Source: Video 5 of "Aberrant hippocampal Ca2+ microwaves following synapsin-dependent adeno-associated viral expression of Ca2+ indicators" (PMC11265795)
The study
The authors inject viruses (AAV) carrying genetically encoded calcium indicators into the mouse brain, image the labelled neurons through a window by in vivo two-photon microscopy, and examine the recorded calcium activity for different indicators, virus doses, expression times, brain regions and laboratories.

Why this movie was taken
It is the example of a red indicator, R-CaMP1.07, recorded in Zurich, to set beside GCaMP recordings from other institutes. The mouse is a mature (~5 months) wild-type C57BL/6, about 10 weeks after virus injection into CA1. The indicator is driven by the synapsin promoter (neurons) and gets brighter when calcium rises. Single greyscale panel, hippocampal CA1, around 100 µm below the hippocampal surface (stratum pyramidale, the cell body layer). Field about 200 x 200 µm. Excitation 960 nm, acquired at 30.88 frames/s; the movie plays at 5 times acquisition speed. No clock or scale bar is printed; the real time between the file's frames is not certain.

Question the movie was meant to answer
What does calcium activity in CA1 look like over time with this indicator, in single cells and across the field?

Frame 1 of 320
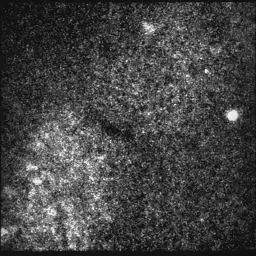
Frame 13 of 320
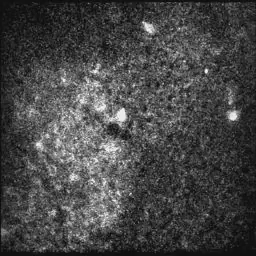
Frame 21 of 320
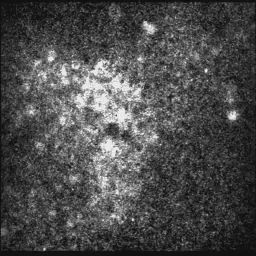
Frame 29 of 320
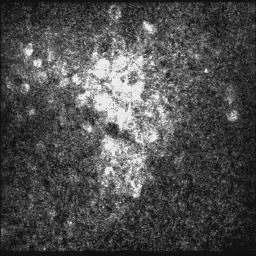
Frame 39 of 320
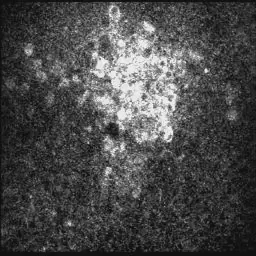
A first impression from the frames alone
The active zone makes one full turn in one rotational sense and re-enters its starting tissue. Seen: dense activity occupies successive sectors around the gap without reversing (about frames 1-30, 39-83, 100-147, 155-181, 192-210). It returns by about frame 220 to territory bright at frame 1, with no fully quiet interval between sectors. Inference: re-entry, in which each piece of tissue is recruited again once it recovers, would give this order. Part of the path lies at or beyond the field edge, so three separate waves in a chance order, or a source circulating outside, are also possible.

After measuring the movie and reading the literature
A slow brain calcium wave curves almost full circle
In mouse hippocampus carrying virus-delivered calcium indicators, a slow abnormal calcium wave curved almost back to its start within view in one of the paper's six movies; in the movie examined here activity went round the field once in order, but two steps lay at the field edge, so a single circling wave is not proven.

The paper describes slow, confined calcium microwaves in CA1 weeks after viral delivery of an indicator and treats them as an artefact. The first reader saw that in the R-CaMP movie activity goes once round the field and returns.

What speaks against one circling wave comes first. Inside the field the circuit cannot be joined: 0 of 309 re-excited pairs of peaks link at neighbour jumps up to 25 frames, where about 3 are expected from the front speed. At about frame 95 cells light along the whole right edge, and near 185 a front enters from below. The vessel-like gap is not a pivot, since the first wave crosses it. There is no second lap: NW tissue is barely recruited on return (18 against 100 grey levels) and the field is nearly quiet by 273.

The ordering itself is real. Activity moves SW, N, NE, E, SE, S and again SW/W, clockwise on screen, through 360-375 degrees about all three centres tried. The tissue is not moving (landmarks within a pixel). Of 386 blocks with at least two peaks, 278 repeat after 180-240 frames, and the cell-scale SW pattern is similar in both episodes (r 0.45-0.48 against -0.06 to 0.16), though common expression pattern could add to that. Another 98 blocks repeat within 20-140 frames, so a fixed long recovery time is not established.

The other movies help only partly. In one of five, Video 3, a bump stays in view, sweeps 334 degrees and ends 29 um from its start; 3 of 6 regions traced there, on the western margin, brighten clearly above their first-frame level, while the rest may only be recovering baseline. Video 2 makes a 215-degree arc in the opposite sense without relighting its start, and Video 6 a 160-degree arc after two waves merge. Video 1 shows several independent waves, and Video 4 no loop. Videos 2-4 come from Scn2a mutants and may share an animal.

So one incomplete circuit (0.45) and separate waves arriving in a rotating order (0.40) are close. Whether recovery of tissue or the shape of the expressing region steers the waves is untested; tracking beyond the field, repeated laps and a null for turning could not be done.

In the parts I read, the paper gives rate, diameter and speed but not looping. Spiral and reverberating waves are known for spreading depolarisation, which makes this a new case of a known kind, resting mainly on one movie.

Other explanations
1) Two or three separate waves entering in a rotating order: 0.40, nearly as likely as the best reading. For: Video 1 (600 um field) has several independent waves, sometimes two at once, recrossing the same tissue; edge entries and the 30-frame link gap here. With three hand-offs a common sense by chance is about 1 in 4 (inference). Against: no quiet interval seen; contiguous component at thresholds 12-45.
2) Path set by the ring or dome shape of expression rather than by recovery: 0.3, can coexist with either. For: the bump follows the bright rim in Videos 2 and 3. Against: opposite senses in Videos 2 and 3 do not exclude it, but the first wave here crosses the field and the gap. Not tested.
3) A stable rotor around the gap: <0.05. Against: gap crossed, no second lap, activity ends by about 273.
4) Drift, focus or display artefact: <0.02.

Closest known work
Nearest opened: PMC11265795 (source). Same waves, with travel, size, speed and recurrence; looping is not described. What is left as new: the near-closed path in 1 movie and the once-round order with re-excitation in Video 5.
PMC7393358 (opened, passages): cortical spreading depression changes direction but no re-entering or spiralling waves were seen in mouse; it cites spiral and reverberating waves in gyrencephalic brain (Santos 2014, not opened) and circling peri-infarct depolarisations in rodents. Same geometry, different phenomenon and region.
PMC6244298 (not opened): cortical waves and spirals recorded electrically. PMC10809036 (not opened): two-photon seizure spread and terminal spreading waves. PMC10998915 (not opened): GCaMP6s in dentate gyrus induces seizures.
Ten PMC title/abstract searches (38 among them; nine listed here) returned no report of rotating indicator-induced microwaves; this does not cover full texts or non-open papers.

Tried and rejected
Whole-image registration for drift failed because activity dominates; landmark matching used instead. Gap as rotation centre: rejected, the angle is the same about other centres and the gap is crossed. Component centroids merged separate bumps in Videos 1 and 6, so brightest-bump tracks and circle fits were used; these still jump between waves in Videos 1, 6 and at hand-offs in 5. The pinwheel-like peak map of Video 2 was not taken as re-entry: its start tissue is not relit (144 falling to 37) and 0 of 4 re-excited pairs join. Event linking crashed once and was rerun: joined pairs were 0 of 309 in Video 5 at jumps up to 25 frames, 0 of 282 in Video 1, 0 of 51 in Video 4, 24 of 42 in Video 3 only at 30, and 11 of 28 in Video 6 at 15, where two waves merge. My earlier statement that Video 3's start tissue relights to near its first level was too broad: it holds at the western margin only.

